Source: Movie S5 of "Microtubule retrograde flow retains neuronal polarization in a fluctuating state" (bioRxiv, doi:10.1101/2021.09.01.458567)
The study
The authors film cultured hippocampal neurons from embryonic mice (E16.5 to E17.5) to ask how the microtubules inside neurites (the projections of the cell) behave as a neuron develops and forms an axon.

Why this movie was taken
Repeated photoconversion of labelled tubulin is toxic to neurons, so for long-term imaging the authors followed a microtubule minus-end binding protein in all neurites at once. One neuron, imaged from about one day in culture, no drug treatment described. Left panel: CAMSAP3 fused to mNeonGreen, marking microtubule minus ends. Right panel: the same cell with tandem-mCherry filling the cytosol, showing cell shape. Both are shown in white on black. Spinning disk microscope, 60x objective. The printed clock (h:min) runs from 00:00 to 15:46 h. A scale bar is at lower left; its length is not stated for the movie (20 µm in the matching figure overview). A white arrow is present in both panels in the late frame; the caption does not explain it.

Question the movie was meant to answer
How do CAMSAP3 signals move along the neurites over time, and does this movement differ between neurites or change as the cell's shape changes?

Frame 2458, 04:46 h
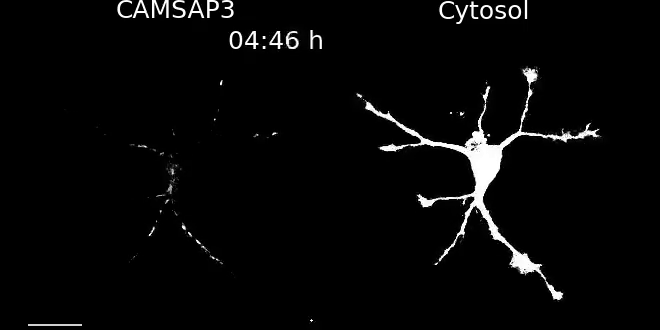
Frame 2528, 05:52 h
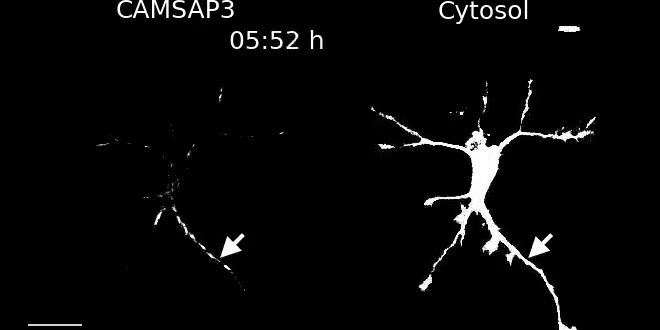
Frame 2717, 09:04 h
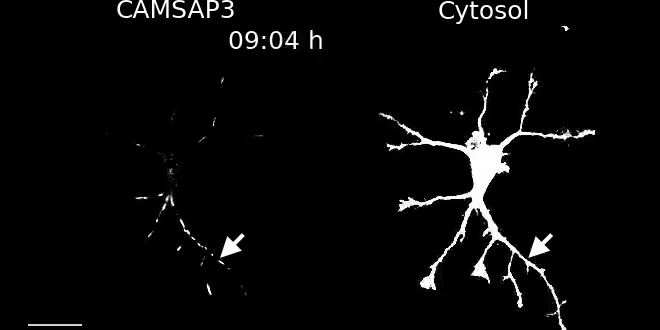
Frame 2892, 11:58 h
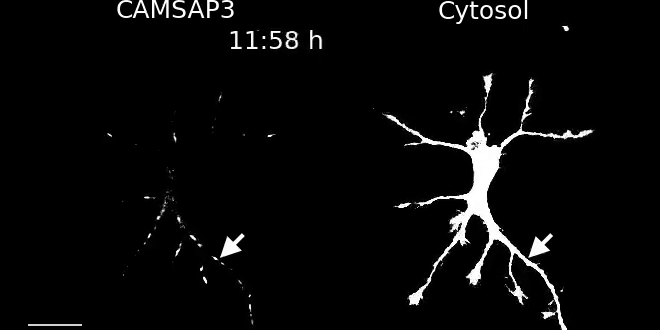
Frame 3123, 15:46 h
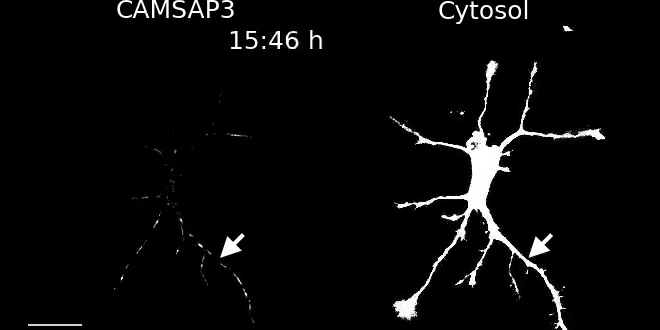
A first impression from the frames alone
Retrograde microtubule flow slows only after the growth surge, about two hours later, and then keeps falling. In the frames, the tip surges from about 04:48 and is at the field edge by 05:07. CAMSAP3 puncta in its shaft still slide somaward at about 0.5 µm/min near 06:00, 0.2-0.3 by 07:20-08:07, and 0.1 or less after 10:00 (bar taken as 20 µm). The sibling stays near 0.3-0.4. Damped flow in axons is already reported (PMC9635826); the order and gradual course within one live cell are the added point. Inference: slowing may consolidate a growth advantage instead of starting it. The tip is out of view, so later growth could hide a second cause.

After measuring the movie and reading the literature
Microtubule backflow slows after the axon grows
In this one neuron the inward slide of microtubules in the future axon slows about two hours after that branch shoots out, which is real but is what the source paper made this movie to show.

Two limits come first. This is one neuron with one surge. And whether slowing consolidates or starts an axon cannot be tested here: nothing was perturbed and the tip leaves view at 05:04.

Microtubules in young neurites slide toward the cell body. The first reader saw that in the neurite that becomes the axon this slide outlasts the growth surge and weakens only later. I merged the three replays of the recording into 478 time points and made kymographs of seven neurites.

The order holds. The tip goes from 32-36 µm to the field edge between 04:25 and 05:04, pulls back briefly, and returns by 05:44. Flow in its shaft has a median of 0.54 µm/min at 4-7 h and 0.12 from 8 h, a fall to 0.22. None of the six other neurites falls as far; the sibling keeps 0.61-0.79 of its flow. The step lies at 06:30-07:00. Known speeds in synthetic data were recovered and field debris does not drift.

Several measurements narrow it. Flow reaches a plateau, with a rebound to 0.2 near 13 h. Two neurites halve late and two are slow throughout, so the axon is clearly slower than four of six others, and than all six only at 13.5-14 h. A clump stalls in the axon before the surge, and distal segments were slow then too, though the shaft was fast again at 4-5 h. A separate tracker that loses fast puncta gives a smaller fall, with low axon values before 5 h.

This is the result the movie was made to show. The caption says flow slows shortly after axon outgrowth. Fig. 2H plots this very cell, with lines at 05:48 and 10:22; Fig. 2E-F gives 10 of 15 cells with axon-specific slowing and their delays; Fig. 2I draws the order. Figs 3, S2, S4 and S5 do not alter this. The published version moves this cell's slowing to 08:02, close to the reader's two hours. The reader's 'added point' is therefore already in print.

The consolidation idea matches the authors' 'molecular wedge', but two of their ten plotted cells slow first, and anchoring microtubules raises axon number (PMC9635826).

One weak lead remains. Two side branches of this axon show bouts of inward flow while the distal shaft is nearly still. One branch is itself still for hours, and the nearby shaft at times moves as fast as branch 1, so it needs more neurons.

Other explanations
1. Cell-wide ageing or light damage: contributes (N2 and N3 reach 0.49 of surge flow after 11.5 h) but 0 of 6 neurites match the axon's 0.22. About 10% as main cause.
2. Drift, splices, loop playback: debris moves under 2 px in 15 h and passes were merged by clock. Rejected.
3. Aliasing: merged sampling and synthetic control. Rejected as the cause of the fall, though pre-surge values are less certain (low coherence).
4. Flow already slowed before the surge: a transient stall and slow distal segments are seen, but the 2-30 µm shaft is at 0.58 in the 4-5 h window. About 10%.
5. Towing of the shaft by growth beyond the field: cannot be tested, tip out of view from 05:04. About 25% as a contributor.
6. Side branches altering flow near the base from 7-8 h: possible for the proximal 0-12 µm only; the 25-55 µm shaft slows too.

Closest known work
Nearest: PMC9635824 (passages opened), the published version: same cell and kymograph; its caption now puts slowing at 8:02 h, about 2 h after 5:48, average delay about 40 min. Nothing of the reader's order is left as new; only the hourly speeds are mine.
PMC9635826 (passages opened): flow dampened in stage 3 axons, kept in dendrites; anchoring raises axon number. No within-cell timing in the passages read.
PMC12718633 (passages opened): stable microtubules flow at median 0.15 µm/min in stage 2b; no axon timing in those passages.
PMC5544698 (search opening only): bulk forward translocation with elongation; relevant to towing.

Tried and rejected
Drift and loop or held frames checked. Panel offset by image correlation was implausible (308 px) and unused. Distal-first slowing: distal axon 0.16-0.30 against 0.60 proximal at 6 h, but distal segments were often slow before the surge as well, so not claimed. My version of the authors' criterion (200-min smoothing, 20% slower than all others) met 6 of 6 only at 13.5-14 h, not at 10:22 or 8:02; my neurite set splits off the upper-right arm and my speeds include stationary and forward puncta, theirs only retrograde ones. Puncta tracking loses fast puncta.

